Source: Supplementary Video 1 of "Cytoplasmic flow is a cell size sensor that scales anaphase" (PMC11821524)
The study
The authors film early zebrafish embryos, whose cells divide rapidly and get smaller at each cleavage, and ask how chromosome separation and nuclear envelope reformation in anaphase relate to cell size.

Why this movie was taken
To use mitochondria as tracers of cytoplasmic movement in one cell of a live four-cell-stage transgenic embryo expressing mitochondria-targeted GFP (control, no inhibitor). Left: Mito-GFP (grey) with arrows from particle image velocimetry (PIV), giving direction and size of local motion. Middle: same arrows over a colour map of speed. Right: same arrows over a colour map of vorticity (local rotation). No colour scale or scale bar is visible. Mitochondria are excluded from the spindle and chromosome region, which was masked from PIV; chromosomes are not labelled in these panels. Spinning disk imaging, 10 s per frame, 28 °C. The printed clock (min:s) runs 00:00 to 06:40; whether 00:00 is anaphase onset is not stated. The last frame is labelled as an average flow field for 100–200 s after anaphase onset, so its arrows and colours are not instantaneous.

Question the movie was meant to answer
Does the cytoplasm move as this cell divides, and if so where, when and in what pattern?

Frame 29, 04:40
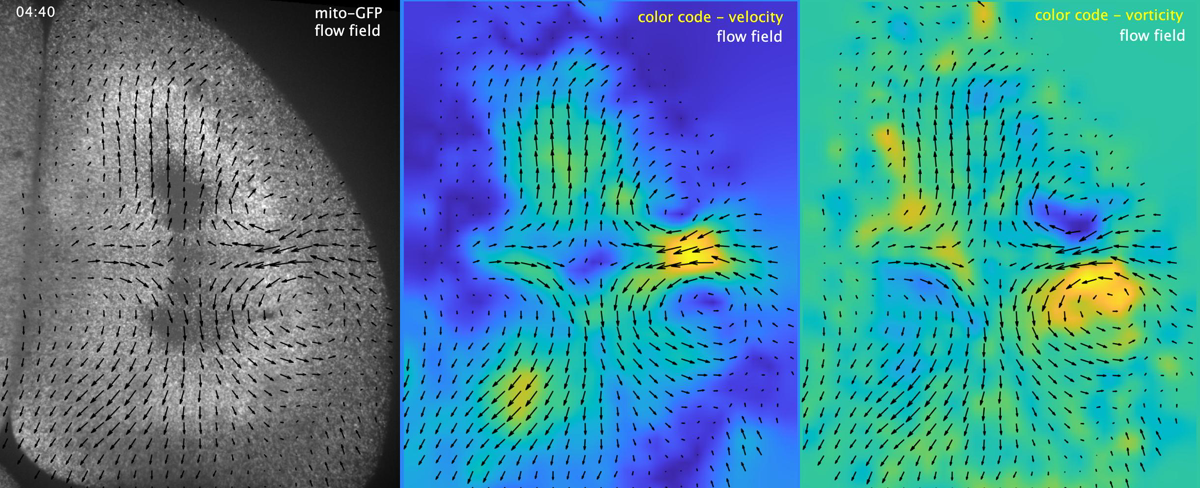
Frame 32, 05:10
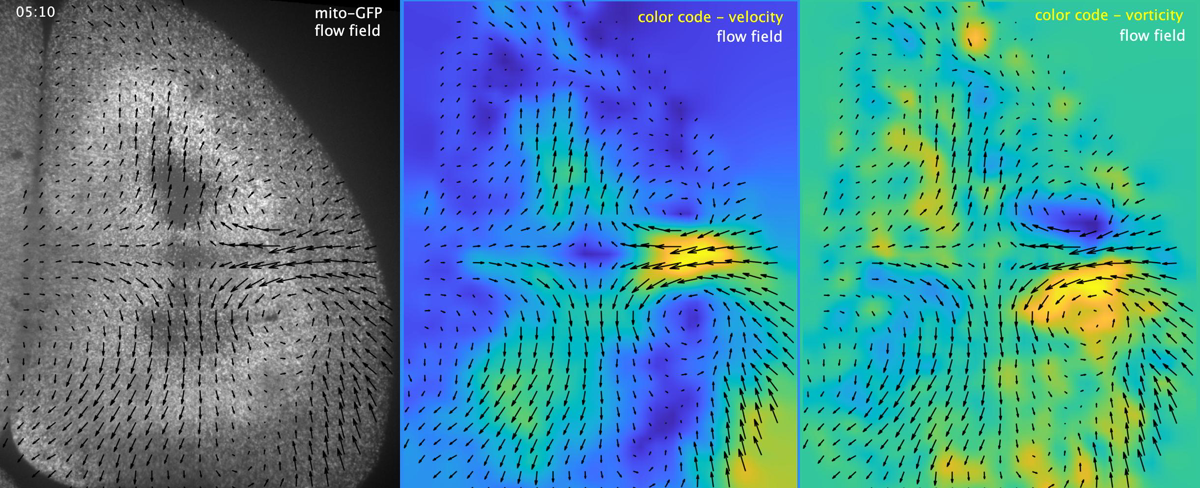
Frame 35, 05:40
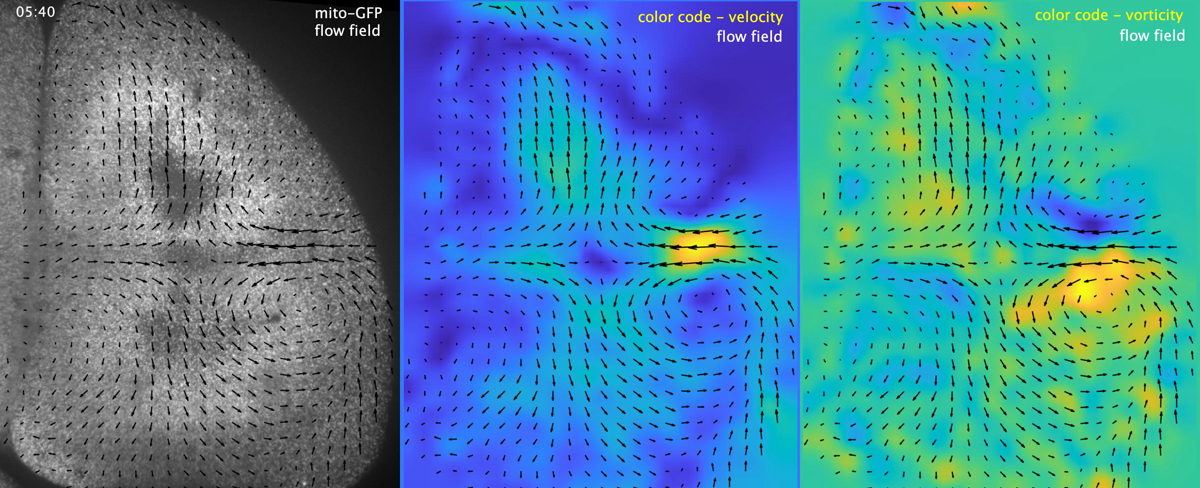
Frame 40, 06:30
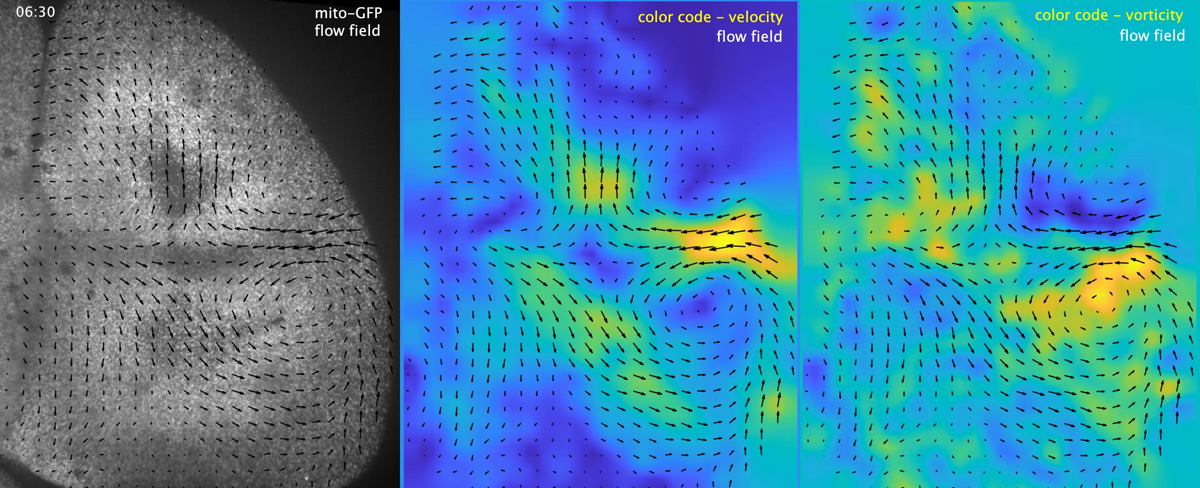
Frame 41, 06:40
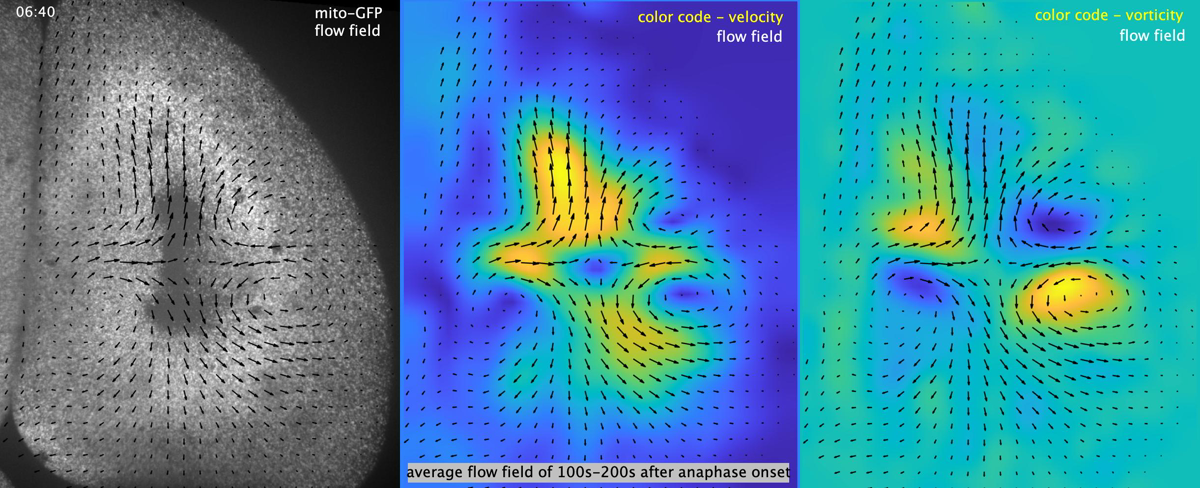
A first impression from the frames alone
Equatorial inflow becomes a one-sided, edge-fed jet while lobe separation slows. Seen: until about 04:20 the inflow is fast beside the spindle on both sides and weak near the free edge. From 04:30-04:40 the outer-facing stream becomes the fastest motion and reaches back to the edge. It persists to 06:30 while the lobes only creep apart. Inference: displacement by separating chromosome masses cannot be the main driver of this late phase, so a second one probably takes over (cortical or bulk actomyosin contraction, furrow-related force, or continued aster growth). The background does not predict two phases with different geometry.

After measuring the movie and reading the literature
Late inflow from the cell's outer edge
In the one dividing zebrafish embryo cell that could be measured, cytoplasm near the free edge stays still for almost three minutes after chromosome separation starts (start time inferred), then within a minute begins streaming inward along the division plane; what drives it was not tested.

What drives the late flow could not be tested: this movie has no actin, myosin or microtubule channel, and no other movie of the paper shows a free edge late in division. What follows is one cell (1 of 1 measurable).

As this four-cell-stage blastomere divides, cytoplasm flows outward along the spindle axis and inward along the equator. The first reader noticed the inflow becoming a one-sided stream fed from the free edge. I masked the drawn arrows and tracked the mitochondrial texture directly.

The change is there. Cytoplasm near the free edge is still through clock 04:00 (mean -0.06, sd 0.08 px/frame), then moves inward at 1.8 px/frame by 05:10 and keeps moving. The stream between edge and spindle becomes the fastest region measured. Cytoplasm below the equator starts moving along the edge towards it. The edge itself barely moves, so this is not drift. The inner-side stream roughly halves but persists.

Several measurements limit the claim. The outer stream exists earlier, and its peak moves outward from frame 21 to 32. Total separation slows by about a third, but only in the upper lobe; the lower one speeds up. Edge inflow and separation flow oppose each other in frames 27-39 (r = -0.62), but only weakly in frames 20-39 (r = -0.27).

Matching the final averaged field puts anaphase onset near 01:30, so edge inflow starts about 170-180 s later (inferred). The paper averages 100-200 s, so most of this phase lies outside its window, and Figure 2b shows weak edge flow. I did not find the late phase in the passages and figures I examined.

The paper already shows that chromosome displacement is not the engine, since cells without DNA flow. I narrowly favour furrow-linked or bulk actomyosin contraction joining the aster-driven flow (about 45%): actin is thick at the edge, and late flow near chromosomes falls after latrunculin B, though the authors read that as timing. Nearly as likely (about 40%), growing asters simply widen the same vortices until they reach the edge; the outward-moving peak fits this, and outer-side flow survives actin inhibition in Figure 3f.

The nearest paper opened, a 2026 preprint, reports myosin-driven midplane flow in frog extract and medaka embryos. What is left as new is the late recruitment of edge cytoplasm while total separation slows. Multi-plane flow maps with labelled microtubules and timed myosin inhibition would decide it.

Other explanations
1. One mechanism, spreading asters (about 40%): dynein-driven vortices enlarge until they reach the free edge. For: the stream's peak moves outward over frames 21-32; asters grow in anaphase; the authors' model has midplane inflow; the DNA-free cell shows one-sided strength. Against: the model is symmetric with no-slip walls, and edge inflow rises while total separation slows. Untested: no microtubule channel.
2. Out-of-plane change or tilt (about 10%): for, in-plane convergence is non-zero; against, outline and texture are stable. Untested: no z-stack.
3. Yolk-to-cell streaming or neighbour movement (about 4%): for, flow enters from the lower free edge; against, it turns in at the equator.
4. Display or PIV artefact (about 1%): arrow-masked re-measurement reproduces it.

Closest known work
Nearest opened: PMC13640693 (passages; 2026 preprint). Xenopus extract and medaka embryos: fluid midplane plus bulk myosin II drives outward aster flow and inward midplane flow. It cites a zebrafish mitochondria-tracking study, probably this source paper, as having similar flow geometry and rates. Same: equatorial inflow, actomyosin as a driver. Left as new: the late recruitment of near-edge cytoplasm while total separation slows, in 1 zebrafish cell; in the passages read, inflow is tied to aster separation as pressure balance.
PMC12916326 (opened, passages): zebrafish unilateral cytokinesis by a ratchet; fluid zone between asters and a contractile band, but no late edge stream in the passages read.
Not opened, search results only: PMC7759381 (frog extract, dynein and actomyosin co-movement); PMC6803361 and PMC7546906 (C. elegans cortical flow in cytokinesis); PMC8713988 (vortices in dividing mouse zygotes).

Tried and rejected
- Lobe positions from dark-region centroids and steepest gradients jumped and failed after frame 36; replaced by half-level margins.
- Matching frame 41's grey image to one frame was ambiguous (peak 0.77 at frame 22); averaged speed field used instead.
- 'Inner stream stops': rejected, about 1 px/frame persists.
- 'Both lobes slow': rejected, only the upper.
- Whole-cell drift: rejected, equatorial edge moves about 3 px.
- Video 3 as a repeat of the edge-fed phase: rejected, no free edge.
- A known-shift positive control for the edge patch was planned but not run; contrast was checked instead.

